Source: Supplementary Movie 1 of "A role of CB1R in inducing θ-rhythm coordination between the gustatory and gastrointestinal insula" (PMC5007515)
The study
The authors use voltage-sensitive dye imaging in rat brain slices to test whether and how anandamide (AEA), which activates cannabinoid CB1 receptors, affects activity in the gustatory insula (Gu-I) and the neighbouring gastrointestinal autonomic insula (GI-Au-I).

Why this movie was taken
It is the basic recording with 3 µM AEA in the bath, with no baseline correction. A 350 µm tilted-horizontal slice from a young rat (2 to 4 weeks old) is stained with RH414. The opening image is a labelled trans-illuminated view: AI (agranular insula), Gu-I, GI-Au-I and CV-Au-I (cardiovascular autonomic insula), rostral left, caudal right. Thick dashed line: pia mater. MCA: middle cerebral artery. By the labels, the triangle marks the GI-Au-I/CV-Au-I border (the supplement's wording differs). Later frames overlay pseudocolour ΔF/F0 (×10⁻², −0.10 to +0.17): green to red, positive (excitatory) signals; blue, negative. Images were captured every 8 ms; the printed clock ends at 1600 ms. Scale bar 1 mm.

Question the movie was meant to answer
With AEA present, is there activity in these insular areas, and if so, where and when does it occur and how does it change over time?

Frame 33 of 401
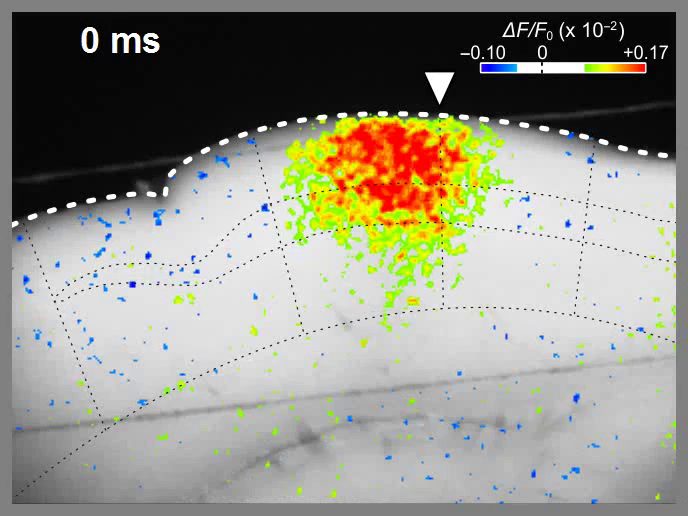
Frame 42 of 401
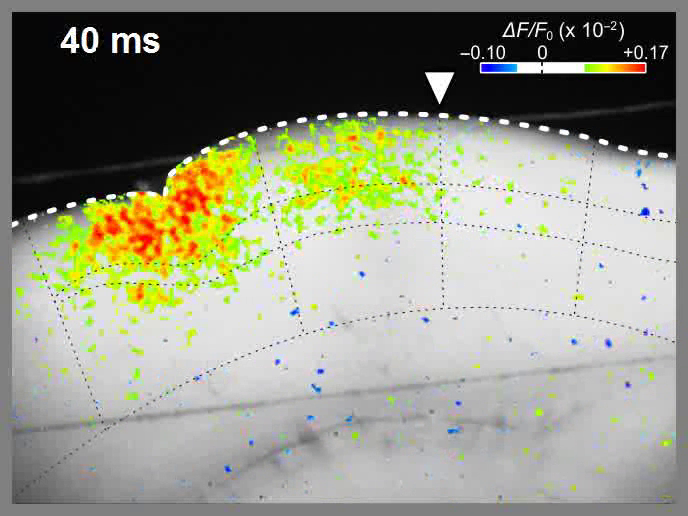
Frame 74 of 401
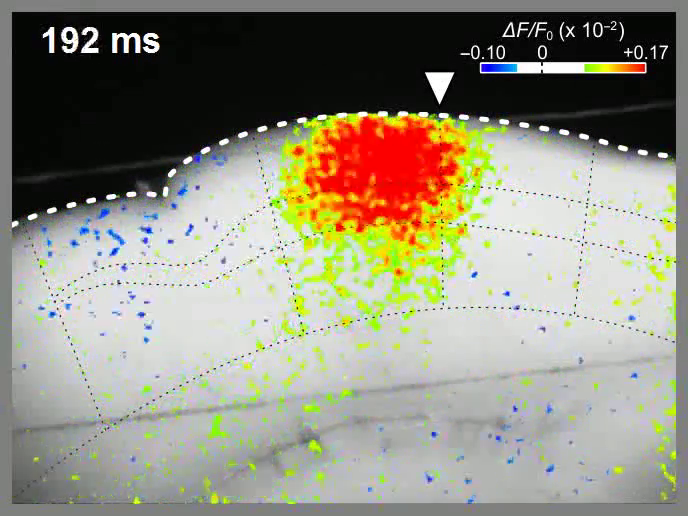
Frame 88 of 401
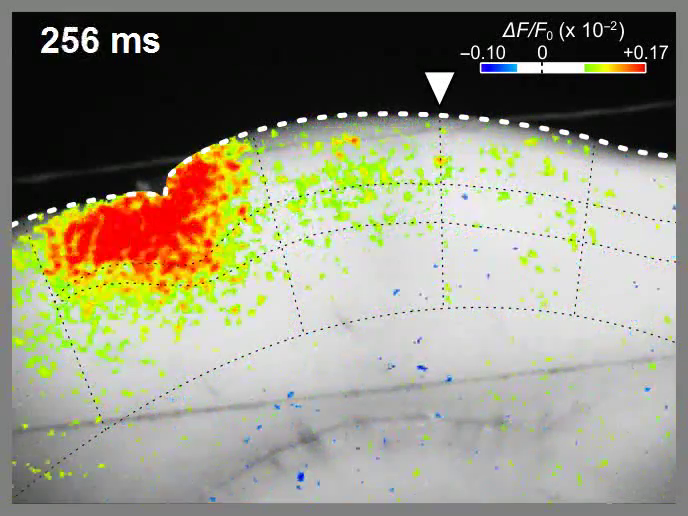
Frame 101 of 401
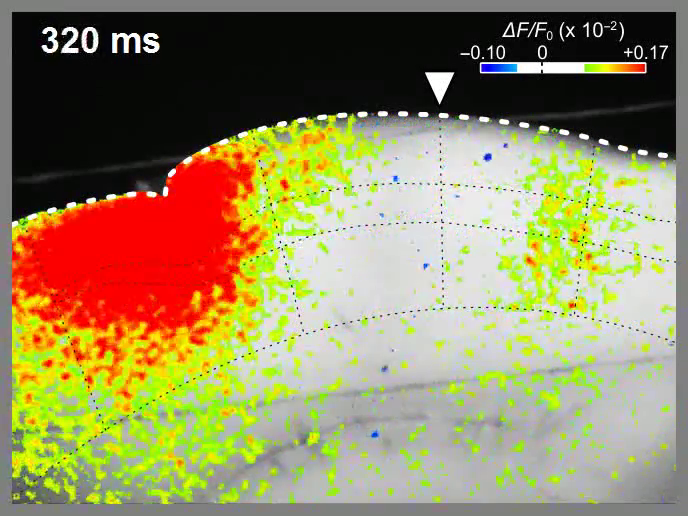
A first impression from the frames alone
Self-sustained 5 Hz rhythm that always runs from Gu-I into GI-Au-I. In every visible cycle Gu-I ignites, saturates and then recruits GI-Au-I caudally before falling silent itself. Matching states return about every 200 ms for 1.6 s with almost no jitter or run-down. A deafferented slice holding such a regular theta-range sequence between taste and visceral areas suggests a local oscillator in Gu-I that drives a follower. Anandamide, perhaps by lowering GABA release through CB1, could unmask it. The drug's role is inference because no control is shown.

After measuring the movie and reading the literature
Taste cortex rhythm leads neighbouring gut cortex
In one rat brain slice bathed in anandamide, a cannabis-like molecule, the taste area lit up about five times a second and in all eight cycles the neighbouring gut area followed about 0.09 s later; this is real, but it is the main result of the paper itself.

What counts against the first reading comes first. The test it proposed, cutting the border, is in the paper, and GI-Au-I did not stop: it ran at about 3 Hz while Gu-I ran at 5–6 Hz, both less regular than in intact slices (n = 5). A strict driver with a passive follower is therefore refuted. Bicuculline left the rhythm unchanged (n = 4), so unmasking by lower GABA release is not established. The movies contain no drug-free, CB1-blocked or cut recording, so the cause cannot be tested in pixels.

The observation itself stands, in one slice. In 8 of 8 cycles the gustatory insula ignites and the gastrointestinal insula follows. Onsets recur every 198.6 ms (SD 3.1), 5.04 Hz, and the lag is 92.2 ms (SD 1.7). The order survives five thresholds and three renderings. Activity grows slightly and does not run down. The cycles are not copies of each other. 'Saturation' is display clipping, and the two areas overlap at the hand-over.

The other movies add little independent evidence. Movie 2 is the same recording with another baseline; Movie 3 is a separate recording of the same slice view under GABA-B block, 5.04 Hz with an 83.6 ms lag. Their close phase match probably reflects chosen display windows (inference); an apparent shared jitter was a duplicated codec frame.

Print supplies the cause. The authors saw no oscillation before anandamide, abolished it with glutamate blockers, a CB1 antagonist (reversibly) and rolipram, and induced it with another CB1 agonist. Gu-I cells fire at 5–10 Hz. I infer that a faster Gu-I oscillator entrains a slower GI-Au-I one. Feedback from GI-Au-I is not excluded: residual coherence after the cut is 0.79, and slices with little GI-Au-I oscillate weakly, though the authors saw no reverse waves.

None of this is new. It is the paper's title claim, plotted from this recording in Fig. 1; a related capsaicin rhythm was reported in 2012, in a paper I could not open. A weak CV-Au-I patch in phase with Gu-I is also already plotted and shrinks with another baseline; it is a weak lead only.

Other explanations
1. Artefact (loop, pump, lamp, vibration). For: close to a round 5 Hz; two separate recordings stay within 12 ms of each other over eight cycles. Against: cycles are not copies; drugs abolish it and a cut changes its frequency; Gu-I cells fire at 5–10 Hz (n = 6). Chosen windows from 2-s captures probably explain the shared phase (inference). 3%.
2. Common input with a fixed delay. For: coherence of 0.79 survives the cut (intact 0.99), and CV-Au-I pulses with Gu-I. Against: the cut splits the frequencies to 5.5 and 3 Hz. 7%.
3. Mutually coupled oscillators, GI-Au-I feeding back. For: both oscillate after the cut; Gu-I becomes 5–6 Hz and less regular without its neighbour; tilted slices with little GI-Au-I gave weak, irregular rhythm. Against: the authors never saw GI-to-Gu waves, and attribute the weak rhythm to less Gu-I tissue. Not excluded; about 30% that feedback contributes, which is compatible with Gu-I leading.
4. TRPV1 instead of CB1. For: AEA also activates TRPV1, and capsaicin gives a theta rhythm here. Against: AM251, ACEA, and the wider TRPV1 spread reported. 5%.
5. Baseline choice creating the order. Against: 8 of 8 cycles in three renderings and at five thresholds; Fig. 6d–g shows that baseline shifts move levels, not timing. It does decide whether GI-Au-I looks negative before each wave. 2%.

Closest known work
PMC5007515 (source; opened) is nearest: same finding, with the controls and cut the first reader asked for. Nothing in the main claim is left as new; the cut goes against the passive-follower part.
PMC6621365 (Saito et al. 2012; not in the open collection): known only through its title and citing text. Capsaicin/TRPV1 induces theta-band synchronisation between gustatory and autonomic insula in rat slices; differs in receptor and in spread over the whole Au-I.
PMC4717328 (opened by keyword): human fMRI of capsaicin, cites the 2012 work.
PMC10935845 (opened by keyword): caffeine-induced 8–10 Hz rhythm in rat oral somatosensory slices with an upper-layer oscillator; different area, drug and frequency.
PMC9200407 (not opened; search abstract): spontaneous theta and beta waves along the human insula.

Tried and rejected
A linear frame-to-clock conversion gave a false 195 ms period. A shared 208 ms interval and cycle-interval correlations of 0.71–0.87 between Movies 1 and 3 looked like an external clock; they came from a codec duplicate at frame 283, and are 0.25, 0.24 and −0.73 without it. Looping rejected by speckle. Threshold dependence of the order rejected. Could not be run: drug-free movie, CB1-blocked movie, border-cut movie, other slices.

